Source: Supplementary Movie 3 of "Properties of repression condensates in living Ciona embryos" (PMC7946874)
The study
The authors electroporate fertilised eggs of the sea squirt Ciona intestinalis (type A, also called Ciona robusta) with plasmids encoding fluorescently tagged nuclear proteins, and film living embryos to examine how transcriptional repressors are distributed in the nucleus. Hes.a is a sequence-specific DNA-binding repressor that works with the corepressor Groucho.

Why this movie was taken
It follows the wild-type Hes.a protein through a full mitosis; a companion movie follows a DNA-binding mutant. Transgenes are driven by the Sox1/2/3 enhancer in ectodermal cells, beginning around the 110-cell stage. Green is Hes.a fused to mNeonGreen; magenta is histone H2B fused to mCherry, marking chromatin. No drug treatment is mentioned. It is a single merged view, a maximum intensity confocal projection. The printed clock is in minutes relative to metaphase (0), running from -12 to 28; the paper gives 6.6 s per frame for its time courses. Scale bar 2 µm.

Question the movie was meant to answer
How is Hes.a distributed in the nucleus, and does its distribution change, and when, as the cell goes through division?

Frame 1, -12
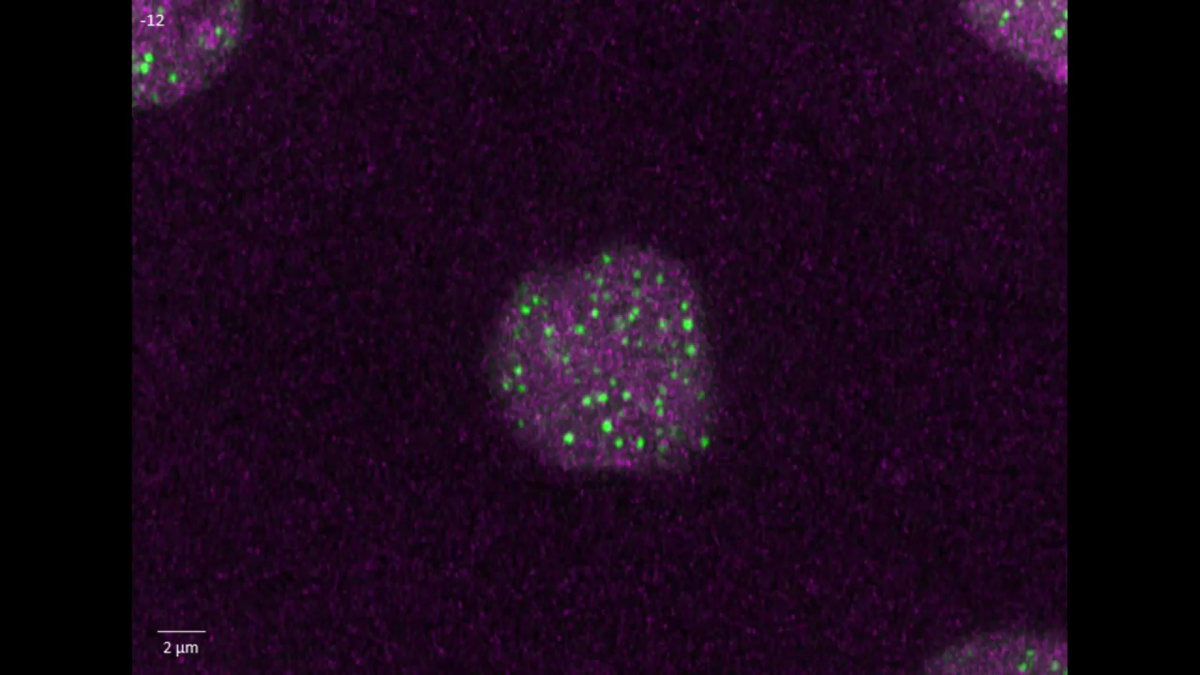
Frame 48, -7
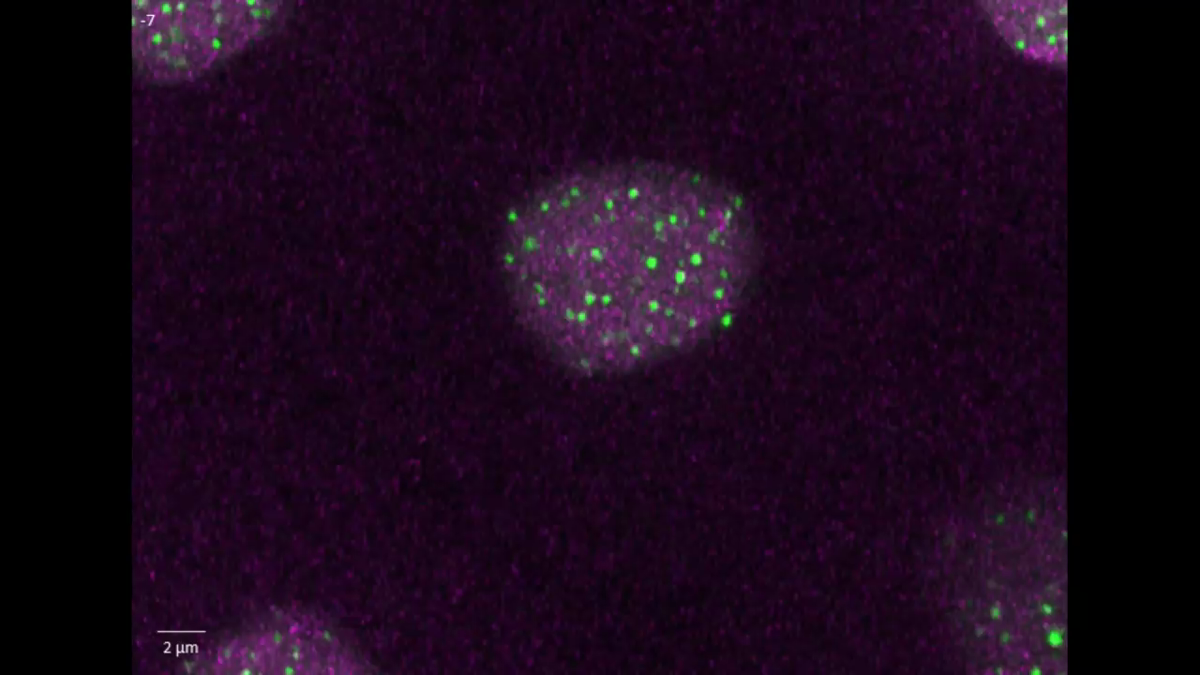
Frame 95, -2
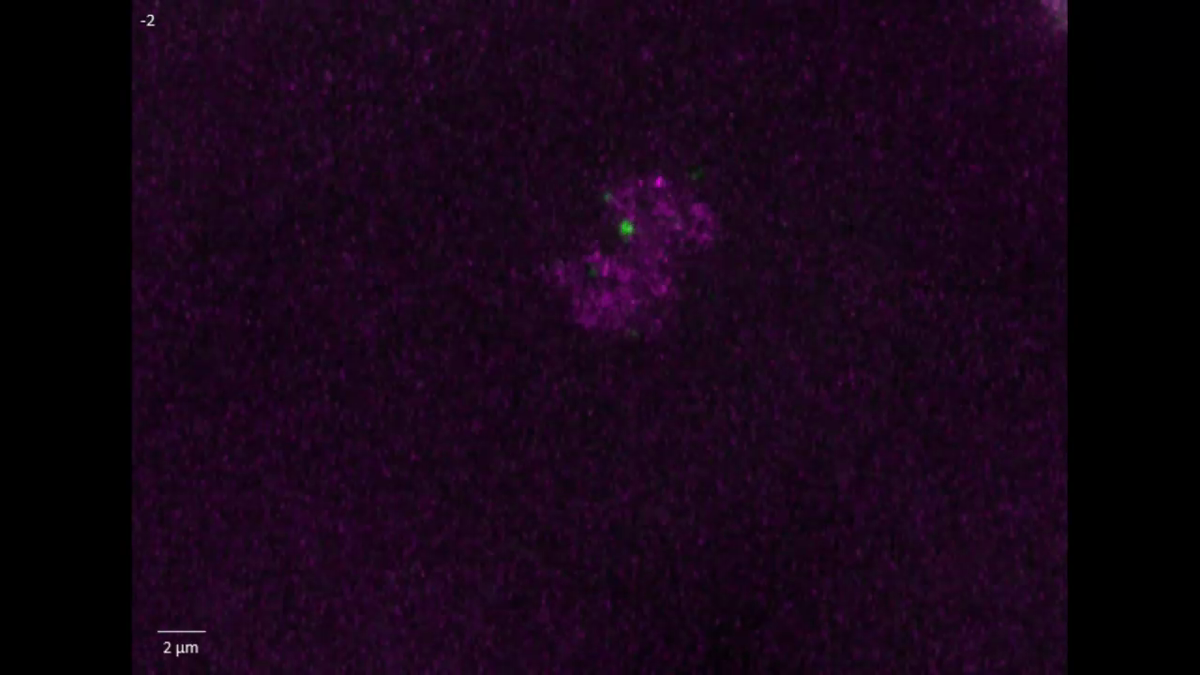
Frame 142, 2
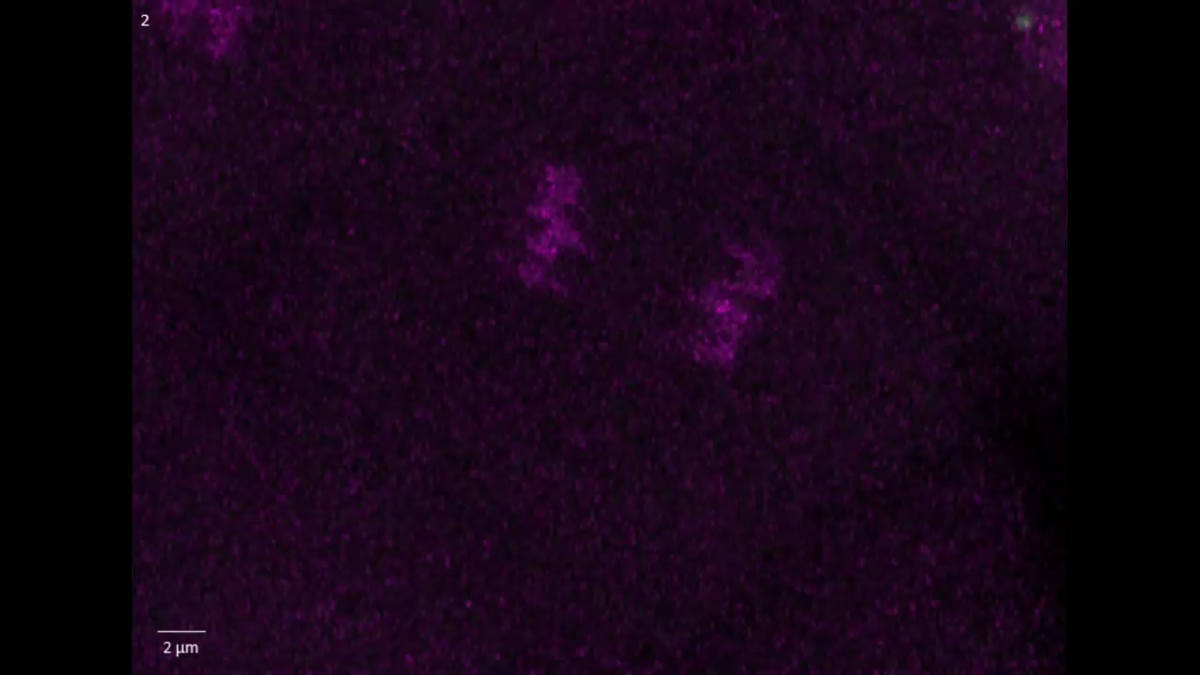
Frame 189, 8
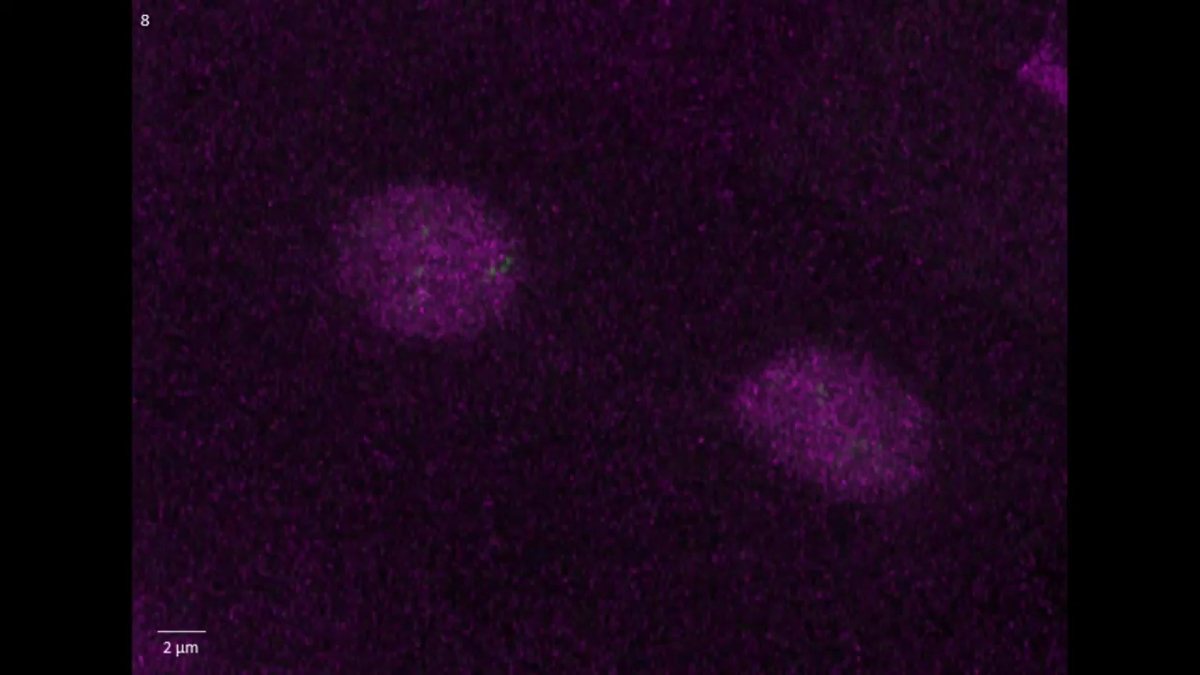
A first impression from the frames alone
Hes.a seems to go missing: puncta dissolve, yet the diffuse nuclear pool falls and the cytoplasm does not gain. If puncta only released Hes.a into a closed nucleus, the nuclear haze should rise. Instead puncta drop from about fifty to ten to fifteen while the haze falls by about half. By my earlier readings the cytoplasm gains nothing visible until the envelope opens, when a smaller remaining pool raises it by about 40%. Early leakage of a larger pool should therefore have been detectable. Inference: Hes.a may be degraded at mitotic entry (vertebrate Hes proteins are known to be short-lived), or it may change to a dimmer or undetected state. Focal loss is the main rival, but H2B falls only by about a fifth over the same period, so focus may explain part and not all.

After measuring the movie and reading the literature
Protein loss before cell division cannot be demonstrated
As this sea squirt nucleus prepares to divide, its Hes.a signal falls by more than half with almost no visible gain in the cytoplasm, but the chromatin marker dims too and the same kind of accounting fails in two companion movies, so these projections cannot show that the protein is destroyed, although a smaller real early departure from the nucleus is likely.

What would settle this, summed raw stacks or an NLS-mNeonGreen control, is not available. So no claim below about where Hes.a goes is tested.

The fall is real. From frame 49 the central nucleus goes from 48 to 16 puncta, and its haze drops to 0.49 by frames 80-84. About 64% of the nuclear signal is lost while the cytoplasmic ring stays near 4.1 grey levels; the last 36% coincides with a rise of 1.76. The first reader therefore suspected destruction.

That step is not supported. H2B was said to fall by a fifth, but its haze falls by 31% and its sum by 41%. The same accounting also fails in both other mitosis movies, one nucleus each: the DNA-binding mutant loses 68% with no gain, and fibrillarin gains as much from its last 18% as from its first 82%. Fibrillarin is only a partial match, because half of its cytoplasmic gain comes before opening. Puncta carry about 12% of projected signal, so dissolving them should barely lift the haze. Bleaching is excluded by a non-dividing neighbour that stays steady.

Depth change is my inference for the shared dimming, and the evidence is mixed. Wild-type edges soften, but puncta broaden only from 7.7 to 8.7 px and mutant magenta edges do not widen consistently.

Dimming does not explain everything. Divided by H2B, Hes.a falls by at least 20% in 4 of 5 wild-type nuclei before collapse; the fifth is largely matched by H2B. In the top-right nucleus the ratio drops while H2B is still high. In mutant haze the count is 0 of 2, though the central summed signal falls to 0.77. All four wild-type neighbours are cropped, and each construct is one embryo. Some Hes.a probably leaves early. Early barrier loss is known in chicken cells, and the small late rise in three of four cytoplasmic sectors fits it, though a neighbour that opened earlier contributes.

The exit test was no help. Its fitted returning fraction is low, 0.22 or 0.01, which taken literally favours loss, but H2B also rises to more than twice the mother, and re-import and synthesis cannot be separated.

The paper plots the nuclear fall (Fig. 5) and says nothing of a protein budget; the authors call Hes.a quickly degraded only for a later assay.

Conclusion: a real nuclear fall, an unproven disappearance, and an early wild-type departure worth one clean control.

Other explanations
1. Early leakage or export (part of the best reading, or the main cause). For: excess over H2B in 4 of 5 wild-type nuclei; late rise in three of four sectors; early barrier loss known in DT40 cells. Against: net ring gain about zero in the window; 1 of 5 nuclei lacks the excess; why the mutant haze lacks it is unexplained. Likelihood as the main cause of the excess: about 0.6.

2. Degradation at mitotic entry. For: excess loss in 4 of 5 nuclei with little visible cytoplasmic gain; authors say Hes.a is quickly degraded, about later stages. Against: the accounting fails also for mutant and fibrillarin. Exit test not decisive: nuclear Hes.a is at 0.66 of the mother by frame 228 and 1.13 by 300, H2B at 1.3 and 2.1; the fitted returning fraction is 0.22 (interval -0.03 to 0.57), and 0.01 in a shorter window. Read literally, those low fractions favour loss, but the two terms are collinear. Likelihood about 0.12.

3. Dimmer or quenched state: untestable here, about 0.03.

4. Bleaching or laser drift: against, steady non-dividing neighbour; under 0.03.

5. Real H2B decline in prophase, not focus: cannot be excluded; it would enlarge the true nuclear loss.

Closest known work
PMC8823707 (opened at passages), the nearest: chicken DT40 cells lose part of the nuclear barrier and leak 3xGFP-NLS before envelope breakdown; most interphase chromatin proteins stay until breakdown, c-Myc leaves early. Same: nuclear protein may exit before opening. Differs: other species, no Hes, no live budget. Left as new: at most an early, DNA-binding-dependent departure of Hes.a relative to H2B, unproven.
PMC7946874 (opened): source; plots the nuclear fall, no budget.
PMC10355831 (not opened; abstract opening): stepwise nuclear pore disassembly in C. elegans.
PMC1402261 (not opened; abstract opening): Hes7 half-life and the segmentation clock; nothing seen about mitosis.
Four relevant searches returned no report of Hes loss at mitotic entry; this search is limited.

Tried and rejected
Exit budget to separate re-import from synthesis: not identifiable, H2B itself rises to 2.7 mother equivalents. Crosstalk as cause of the H2B fall: rejected. Saturation or clipping: too small. Bleaching: rejected. Movie 5 as turnover control: too short. First H2B-only segmentation merged edge nuclei and printed text, replaced in a check. The bottom-left zone in a check missed its nucleus and was redone in a check. My first draft called the top-right neighbour steady; it is only steady to about frame 74, and its ratio then falls.

